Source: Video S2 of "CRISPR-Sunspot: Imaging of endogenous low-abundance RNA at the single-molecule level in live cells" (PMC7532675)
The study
The authors build a CRISPR/Cas9 method for labelling endogenous mRNAs in cells, using SunTag to amplify the signal, and test it in U2OS cells and in primary rat hippocampal neurons.

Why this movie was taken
It is the live-neuron test with guide RNAs (sgCamk2a) and PAMmer oligonucleotides directed at endogenous Camk2a mRNA; a separate video shows the non-targeting control. The neuron is from embryonic day 18 rat, at day 8 in culture, expressing dCas9 fused to 24 GCN4 peptide tags plus scFv-sfGFP, which binds those tags. The grey signal is scFv-sfGFP: it is meant to mark Camk2a mRNA, but unbound scFv-sfGFP also fluoresces. The single panel shows a dendrite; the paper says proximal dendrites, 10-50 µm from the cell body, were filmed by spinning disk confocal, 60x. Which end faces the cell body is not stated. The stated interval is 1 s; the printed clock runs from 0 to 60 s, but the file has 46 frames, so frame spacing is unsure. Scale bar 10 µm.

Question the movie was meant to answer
How is the scFv-sfGFP signal distributed in the dendrite, and does that distribution change over time?

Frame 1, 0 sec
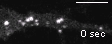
This hippocampal dendrite holds its scFv-sfGFP in two pools: a dim haze filling the shaft, and about a dozen discrete puncta, several far brighter than the rest. The haze is probably mostly unbound, diffusing antibody. Each puncta should be a site where dCas9, guided by sgCamk2a and PAMmer, carries up to 24 scFv-sfGFP copies on its GCN4 tags.

Camk2a mRNA encodes a synaptic kinase. From other work, neurons package it with RNA-binding proteins into granules, which kinesin and dynein move along dendritic microtubules, with long pauses, so that the kinase can be made locally near synapses. The movie asks whether the labelled particles behave this way: whether they sit still, jiggle or travel.

Now the particles are unevenly spread, with a cluster in the thicker shaft, a bright touching pair farther along, a lone spot in the thin stretch and one at the shaft's edge where a faint process seems to leave. The shaft tapers, so the wide end probably faces the soma. The unequal brightness could mean several mRNAs per granule, but also differing tag occupancy, overlapping particles or aggregated reporter. One frame cannot separate these or show motion, and target specificity rests on the non-targeting control.

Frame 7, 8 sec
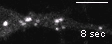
Most of the labelled particles are held in place, while one or two appear to make short directed moves. The bright particle in the wide shaft, the cluster, the touching pair and the lone spot in the thin stretch keep their order. Their small common shift toward the wide end, up to about 0.5 µm, may be dendrite or stage drift. They are probably tethered or paused granules, though immobile reporter aggregates would look the same.

The particle at the shaft's edge behaves differently. It jiggles until about 5 s, then moves roughly 1 µm toward the wide end and into the shaft margin by 8 s, farther than its neighbours and so not explained by drift alone. A dim particle from mid-shaft seems to go the opposite way, about 2 µm to beneath the bright pair in 3 s. That speed, near 0.8 µm/s, would suit microtubule motors, but the spot is faint and its identity between frames uncertain. Opposite directions would suggest bidirectional transport rather than bulk flow.

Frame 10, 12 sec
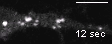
Two particles along the shaft margin beneath the bright pair now travel slowly toward the wide end, covering about 0.9 and 1.3 µm in 4 s, or roughly 0.2-0.3 µm/s on the printed clock. They progress frame by frame while the wide-shaft particle, the main cluster and the lone distal spot hold position, so whole-dendrite drift cannot explain the motion. The bright pair creeps about 0.4 µm the other way, barely above jitter.

Such a slow, sustained move would fit motor-driven granules that pause often, but drifting margin material or constrained diffusion could look similar over so few frames. Dendritic microtubules are known to be of mixed polarity, so direction does not reveal whether kinesin or dynein pulls. The fainter traveller comes to overlap a dim spot under the pair, so its identity is less secure. No further outward run appears, so my suggestion of bidirectional transport remains weakly supported.

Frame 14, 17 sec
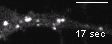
The labelled particles now move in both directions while their brightest neighbours stay put, which favours independent movement of individual particles over drift. Below the main cluster, a particle seems to jump about 1.3 µm toward the wide end and the shaft margin between 12 and 13 s, then nearly stalls. A dim neighbour creeps about 0.6 µm the other way; the two could have been swapped in that jump. More securely, the lower spot of the small pair beside the cluster advances about 0.8 µm toward the thin end, giving my bidirectional suggestion modest support.

Under the bright pair, the brighter margin traveller has stopped at the shaft edge, while the fainter one probably continues about 1.7 µm in uneven steps and comes to lie beside it. Run-and-pause movement suits motor-driven granules that intermittently tether, but diffusion and brief capture could do the same. The main cluster's outline changes and a small lobe becomes clearer, suggesting several particles held together.

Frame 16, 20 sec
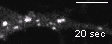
Two of the smaller labelled particles move toward the wide end while the large ones remain held, so the stop-and-go pattern continues. The particle below the main cluster, nearly stalled since its jump, wavers in place until 18 s, then shifts about 0.7 µm along the shaft margin by 20 s. It looks stretched along its path, as a spot moving during the exposure would, although two overlapping particles could also do this. The cluster beside it does not move, and the wide-shaft and lone distal particles shift only about 0.2 µm. At the wide end, a further particle becomes distinct at the edge of view by 18 s, perhaps arriving along the dendrite or rising into focus.

Beside the stopped margin traveller, the faint spot gives way to a streak at 18 s, then a spot about 1 µm nearer the wide end, with a weaker one left behind. A granule may have left its tether and run again, but a separate particle coming into focus would look the same. Both moves are consistent with intermittent motor pulling or with brief release and diffusion; the lower spot beside the cluster barely advances, so outward transport gains little support.

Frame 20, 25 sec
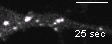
Outward movement now has its best support: two labelled particles advance toward the thin end while the main cluster stays fixed and the bright pair shifts about 0.4 µm the other way. The faint mid-shaft particle, which had moved toward the wide end by 20 s, seems to reverse after 21 s and covers about 1.4 µm in 4 s, finishing brighter beside the bright pair. Reversal would fit a granule carrying opposing motors, or motors on mixed-polarity microtubules. A dim spot already lay near its endpoint, however, so overlap, refocusing or exchanged identities could contribute.

The lower spot beside the cluster holds until 22 s, then moves about 0.6 µm and becomes faint and stretched. The particle at the base of the faint side process shifts about 0.6 µm, mostly between 21 and 22 s, then stops.

The traveller in the wide shaft's margin has almost stalled. The bright wide-shaft particle wanders back, then forward by about 0.7 µm, more like loosely confined motion than rigid anchoring.

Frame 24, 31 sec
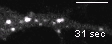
The labelled particles again run briefly and pause, with the clearest trip back toward the wide end. The spot beside the bright pair dims by 27 s as a faint one appears about 2 µm nearer the wide end; this becomes a streak along the shaft at 28 s, then a spot over 1 µm farther on at 29 s, where it stalls. One particle would average roughly 0.8 µm/s, a speed suited to microtubule motors. Because a weaker spot stays beside the pair, the brightening I noted at 25 s was probably overlap of two particles rather than one refocusing, though identities remain uncertain.

The particle at the side process's base, stopped earlier, advances about 1 µm in two steps toward that process, perhaps entering it. The lower wide-shaft traveller holds until 28 s, then slips about 0.8 µm toward the wide end. The bright particle above it steps about 0.8 µm toward the thin end, returns by 29 s and steps out again by 31 s, so its confinement, if any, is loose. The particle at the wide end's edge of view, present since 18 s, is lost by 28 s, having left the view or the focal plane. The main cluster, pair and distal spot stay held.

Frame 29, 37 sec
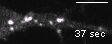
The main cluster loosens, giving the clearest sign so far that it holds separate particles close together and is not one solid aggregate. It lengthens along the shaft until 35 s, then resolves into two bright spots about 1.2 µm apart, the outer lying slightly nearer the thin end. Weakening tethers or a brief motor pull could do this, but so could rotation or refocusing.

The bright wide-shaft particle advances about 0.7 µm toward the thin end while the traveller below it slips 0.3-0.4 µm the other way, so drift cannot explain both. The advance is steadier than its earlier wandering and carries it beyond the earlier range, to about 2 µm from where it lay at 22 s. That is too far for a tight tether; slow pulling with pauses, or diffusion in a larger compartment, would fit better.

The spot beside the bright pair moves about 0.8 µm toward the wide end by 33 s, then nearly stalls. The faint mid-shaft particle seems to approach it and disappears as a separate spot, so they may overlap.

The particle at the side process stays at its mouth, so I have no support for entry. The bright pair remains held.

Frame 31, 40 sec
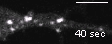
A faint labelled particle in the thinning shaft beyond the bright pair appears to run toward the wide end, extending bidirectional traffic into a stretch where only the lone spot had stood out. It is drawn out along the shaft at 37 s, has moved about 0.5 µm by 39 s, then covers about 1.4 µm by 40 s. That averages roughly 0.6 µm/s with a faster last step, in the range of microtubule motors. It is barely above the haze, so a second particle coming into focus could mimic the jump.

The main cluster draws together again, its two spots merging at their edges, so the loosening was reversible and not a release. Loose tethering would allow this, as would rotation or refocusing.

The particle at the side process slips back about 0.3 µm toward the shaft, further weakening the idea of entry. The spot beside the pair and both wide-shaft particles shift 0.4 µm or less, within their usual wandering, while the pair and lone distal spot stay held.

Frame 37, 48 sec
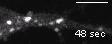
The dendrite is now mostly in a holding phase: no labelled particle makes a convincing long run, and the bright pair and lone distal particle stay within about 0.5 µm. The bright wide-shaft particle wavers a little more, slipping about 0.5 µm toward the wide end by 47 s and returning part way. The main cluster contracts further, its two lobes closing into one compact, tilted body by 45 s. This supports loosely held particles that re-pack or rotate rather than separate.

The particle at the side process backs toward the shaft and wide end by about 0.8 µm up to 45 s, then returns part way. It appears confined around the branch point, not entering the process. The faint particle beyond the bright pair shifts only about 0.4 µm more by 41 s, as a streak, and is lost by 43 s. It may have left focus, so the run I suggested at 40 s remains unconfirmed.

A faint particle becomes distinct along the margin 1-2 µm behind the lower wide-shaft traveller from about 44 s. At the edge of view in the wide end, a particle is visible again from 45 s, as one was before 28 s; it may be arriving from farther along the dendrite, returning, or rising into focus.

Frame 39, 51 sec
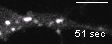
The labelled particles stay local but are less still than during the hold I described at 48 s: several shift by under 1 µm, and none makes a long run. The bright wide-shaft particle slides about 0.5 µm toward the wide end while the one below it moves about 0.4 µm the other way. Each reverses its direction of 31-37 s, which fits loose confinement around a tether better than sustained transport, and their opposite moves rule out simple drift.

The main cluster stretches along the shaft again without resolving into separate spots, so its members probably remain loosely linked, though rotation would look similar. The particle at the side process returns about 0.7 µm toward its mouth, mostly by 49 s, then nearly stops; it still oscillates at the branch point without clear entry. The spot beside the bright pair dims and becomes an oblique streak, perhaps from movement or defocus. The particle at the wide-end edge lingers, so its arrival remains unproven.

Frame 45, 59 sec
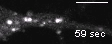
Particles leave their resting places again, in both directions, ending the quieter phase. From the spot beside the bright pair, a particle separates after 56 s and covers about 1.6 µm toward the wide end by 59 s, leaving a dimmer spot behind. Meanwhile the lower spot beside the cluster, long stalled at the margin, creeps about 0.7 µm the other way, so the two converge. About 0.5 µm/s suits motor transport, though brief free diffusion remains possible.

The bright wide-shaft particle backs up until 55 s, then moves about 1.3 µm toward the thin end, over half in the last second, while its neighbours hold. It thereby retraces much of the roughly 2 µm it covered between 22 and 37 s, so it roams a stretch of shaft rather than sitting on one tight tether. The faint margin particle behind the lower traveller closes up to touch it at 59 s.

The main cluster resolves again into two spots, about 0.9 µm apart at 55 s and nearly 1.2 µm by 58 s, supporting linked particles. The side-process particle stretches outward at 54 s, lies about 0.8 µm along the process at 56 s, then returns. A faint spot is left about 2 µm farther out from 56 s. A small piece may have separated and entered, though a second particle coming into focus would look the same.

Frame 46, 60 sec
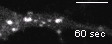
The labelled particles pause again in the last second. The bright wide-shaft particle stays where its 1.3 µm move ended, so it was not at the start of a longer run. The two converging margin particles stay about 1 µm apart without merging, each shifting 0.2 µm or less. The main cluster begins to close from two spots into one lobed body, repeating its reversible loosening, though rotation would look similar. The faint spot along the side process persists at about twice the local haze and sits slightly farther out than at 56 s, weak support for a particle inside the process. The thinning shaft shows only flicker.

Over the minute, the scFv-sfGFP particles keep nearly the same layout: the cluster, pair and distal spot stay held, the bright wide-shaft particle roams about 2 µm and comes back, and a few smaller ones make short, intermittent moves both ways. This fits mRNA granules that are mostly confined and occasionally pulled by motors, as known from other work. Diffusion and capture remain possible. The paper's non-targeting control dendrite shows mostly haze and no comparable set of lasting shaft particles, which supports labelling that depends on the Camk2a guide, though it is only one dendrite.

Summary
In this dendrite, scFv-sfGFP forms a dim haze, probably mostly unbound antibody, and discrete particles that should carry dCas9-GCN4 on Camk2a mRNA. Most particles, including the main cluster and bright pair, stay held or loosely confined all minute, while a few smaller ones move briefly and then pause. Camk2a mRNA tracked with molecular beacons was confined about 59% of the time and otherwise moved at about 1 µm/s in both directions (PMC8020670). Such alternation would keep messages available near synapses.

Two margin particles near the bright pair move at about 0.2-0.3 µm/s toward the wide end (8-12 s), slow enough to count as confined by that study's 0.5 µm/s limit. Particles then move both ways (12-25 s), and the clearest run, about 0.8 µm/s toward the wide end, follows at 27-29 s. The bright wide-shaft particle travels about 2 µm toward the thin end between 22 and 37 s and is mostly back by 55 s. The main cluster splits and closes between 31 and 48 s, and splits again from 55 s. A mostly quiet phase around 40-51 s ends when a particle leaves the spot beside the pair and the wide-shaft particle moves 1.3 µm (55-59 s). Motors or diffusion with capture could produce these moves.

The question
The movie answers this partly. The distribution is clear: 0 sec shows uneven particles over a diffuse haze, in the shaft, the thin stretch and at the base of a side process. Comparing 0 and 60 sec, the large-scale layout hardly changes, but local positions do. A particle below the main cluster probably ends about 3.5 µm nearer the wide end (0, 17, 31, 60 sec), and smaller particles rearrange beside the bright pair. The shaft as a whole shifts only about 0.3 µm, so drift cannot explain this. Bidirectional motion is likely, but crossing faint spots weaken the tracks. The printed clock advances 1 or 2 s per frame, as if 61 one-second frames were exported as 46, so speeds are approximate.

The paper's non-targeting control dendrite shows haze without comparable lasting particles along its shaft, only a bright spot at its wide end. That argues against general reporter aggregation and for guide-dependent particles, though it is one dendrite and display scaling may differ. This movie alone cannot show that each particle contains Camk2a mRNA or which motor acts.

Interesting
First, the main cluster repeatedly opens into two spots and closes (17, 31-48, 55-60 s). It may be several granules linked by a loose scaffold; multi-copy Camk2a granules and fusing dendritic mRNA particles have been reported (PMC8020670). I am moderately sure it is composite, less sure it is not rotating or refocusing. Fast z-stacks with two-colour Camk2a smFISH after fixation would test this.

Second, the particle at the side process's mouth (0 sec) probably moves nearly 2 µm into the shaft margin by 17 sec, returns by 31 sec and then moves to and fro. It stretches into the process at 54 s and lies about 0.8 µm along it at 56 s before returning, and a faint spot remains farther out until 60 s. The branch point may capture granules or slow their entry, with a small particle perhaps passing. Confidence is low to moderate, since particles could have exchanged. Longer tracking with microtubule and actin markers, across many branches, would show whether residence there is unusual.

Third, a small bulge beside the main cluster holds diffuse signal that brightens over the minute while the shaft haze hardly changes, and looks more distinct at 48 and 60 sec. It could be a spine or filopodium near held granules. Confidence is low; focus or glow from the brighter cluster may explain it. A membrane marker with PSD-95 would identify it, and local stimulation would test whether granules are retained there.

